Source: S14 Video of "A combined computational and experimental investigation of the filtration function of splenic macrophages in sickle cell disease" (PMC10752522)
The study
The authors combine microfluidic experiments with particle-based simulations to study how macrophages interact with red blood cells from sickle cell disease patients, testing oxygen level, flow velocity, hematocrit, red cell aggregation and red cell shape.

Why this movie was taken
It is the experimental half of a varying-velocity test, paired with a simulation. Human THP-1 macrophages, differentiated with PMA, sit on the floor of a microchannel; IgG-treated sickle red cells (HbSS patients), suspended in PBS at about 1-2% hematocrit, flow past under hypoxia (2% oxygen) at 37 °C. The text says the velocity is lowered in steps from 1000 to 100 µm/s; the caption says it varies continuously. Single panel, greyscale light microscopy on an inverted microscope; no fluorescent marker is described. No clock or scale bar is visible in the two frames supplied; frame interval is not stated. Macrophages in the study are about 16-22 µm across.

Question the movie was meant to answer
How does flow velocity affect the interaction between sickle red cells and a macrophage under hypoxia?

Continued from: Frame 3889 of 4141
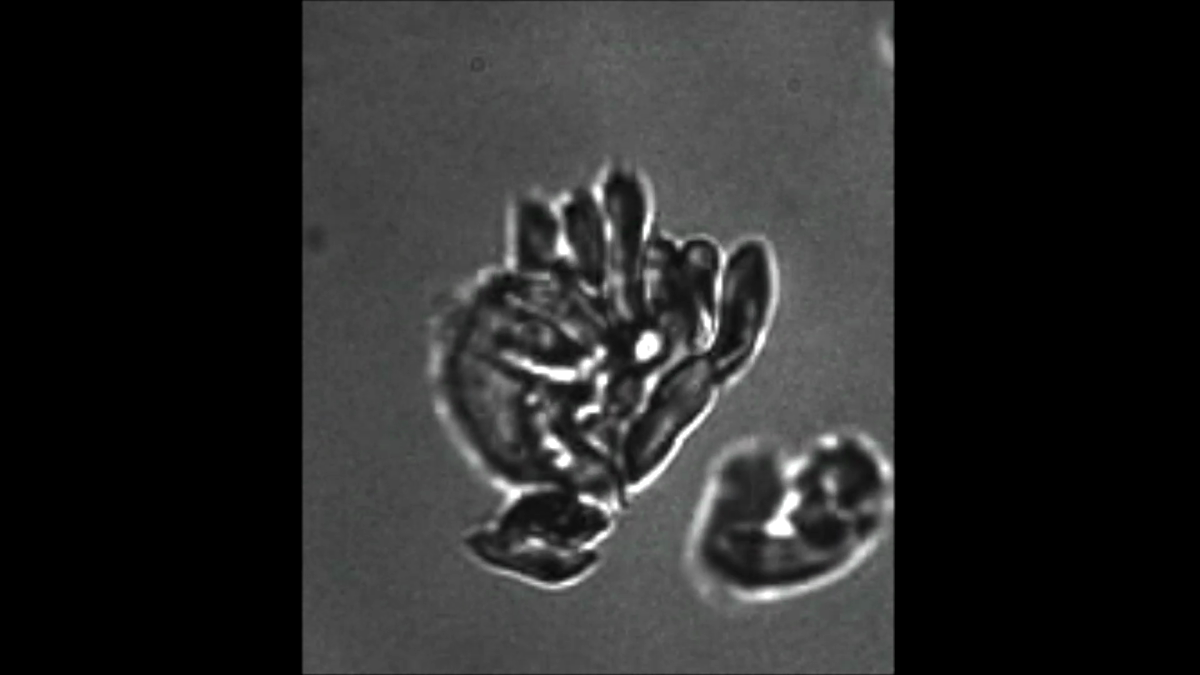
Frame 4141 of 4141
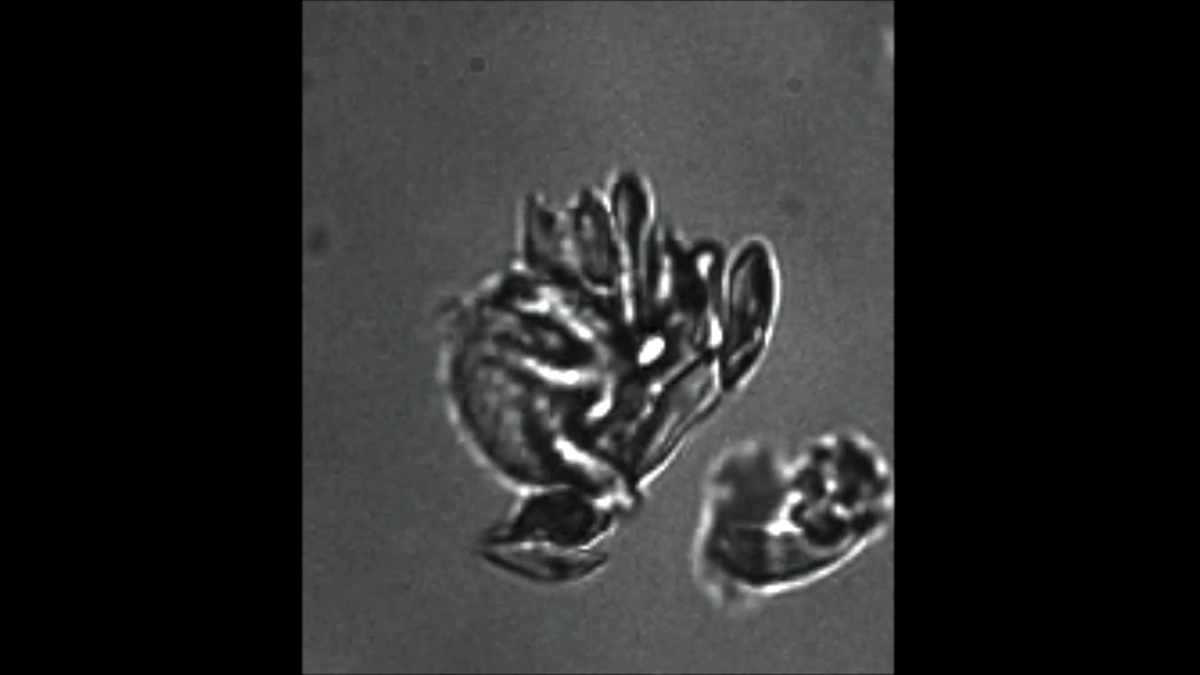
The macrophage ends the movie with its whole rosette in place, although flowing cells still reach it. Soon after the start one elongated cell, smeared by motion, ran up against the outer cell on the upstream flank; another passed below the jagged companion, and a third blurred across the flat end of the neighbouring clump. No capture moved, and none of the three stayed. After that only faint shadows cross. Many IgG–Fcγ receptor bonds probably hold the inner cells, and the load outlasts these collisions.

The other changes came early, as the whole field refocused over a few tens of frames, and the contacts then stayed fixed. The new focus shows a thin, pointed cell beneath a rounded one at the far rim, and a bright strip where the third cell meets the outer cell. It replaces the dark spike with a bright knot, so I overrated that spike as a lasting cell or fold, and what looked like one folded cell at the rim is again the jagged companion with a thin neighbour.

Overall, cells streaked past early and lodged as flow slowed, fitting longer contacts favouring adhesion, and the inner captures then held when flow quickened. The unmeasured speed prevents a threshold estimate, and engulfment remains unproven.

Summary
The macrophage acts as a sticky filter. Its Fcγ receptors are known to bind IgG on red cells, and a cell stays only if enough bonds form to outlast the drag. Frame interval is not stated, so times are frame numbers. Red cells streaked or tumbled past a bare macrophage until about 850. The first spiculated capture arrived near 860, a spindle-shaped cell near 1085, and a tip-anchored cell by about 1220. From 1282 captured cells caught others: a first such pair broke loose near 1387, and longer-lasting clusters grew on the upstream side from 1681. Around 1800–2700 cells near the floor moved slowly, and some stopped without touching the macrophage. Between about 2720 and 2790 the flow visibly accelerated. The outer aggregate was torn away, while the first cells and the tip anchor stayed. Two more cells lodged by 2836. The picture went black near 3241, but the same arrangement returned at 3256–3305, so the rosette survived, and it lasted to 4141 despite several collisions. Membrane protrusions came and went, and no engulfment was proven.

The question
Partly. Capture wins as flow weakens. Cells near the floor crossed roughly half to one macrophage width per seven frames at 533–694, when none stayed, and about a twentieth at 1814–1898, when clusters were growing. When flow quickened again, one cell went from about a thirtieth of a width to a third per seven frames (2717–2780). This removed cells held by other cells, but not the earliest captures. So slow flow favours attachment, and faster flow selects the firm bonds. Afterwards passing cells touched the rosette and left (3158–3207, 3452–3466, 3893), apart from the pair at 2836. These are relative speeds, valid only if playback is uniform, and exposure time and captured-cell number rose together as flow fell. Cells resting on the floor can mimic capture. The paper's oxygenated movie shows mostly rounded cells passing, with few staying, but its flow may not match. One macrophage, with no IgG-free control, gives no threshold velocity.

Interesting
1. The third cell was caught by one tip, where the macrophage's edge was drawn into a short cone, and then pointed upstream for the rest of the movie (1198–1345, 3232). Drag alone should not hold it so. A stiff contact, active pulling by the macrophage, or a resting free end could. The geometry is certain, the cause is not. Image contact footprints by interference reflection, block Fcγ receptors, and inhibit actin.

2. Captures crowd the upstream flank, while much of the downstream rim stays bare. Secondary trapping is seen directly (1282, 1681, 1849, 1996), and a related chip study also found cells gathering near earlier ones [PMC9963977]. Collision frequency or receptor polarity could add to it; a dark cell on the downstream rim stayed only about forty frames (3158–3200). I am fairly sure of the bias in this one cell. Reverse the flow midway, and image the receptors.

3. A heavily loaded macrophage shows no clear engulfment by 4141. In a related study with THP-1 macrophages, sickled cells under hypoxia were taken up in about five minutes on average, faster than unsickled ones, and many kept their sickled shape inside [PMC9963977]. The movie may therefore be too short, crowding may slow uptake, or some rods and the two dark bodies (3286, 3880) may already be inside. Use a pH-sensitive red-cell label with confocal imaging and a known clock.

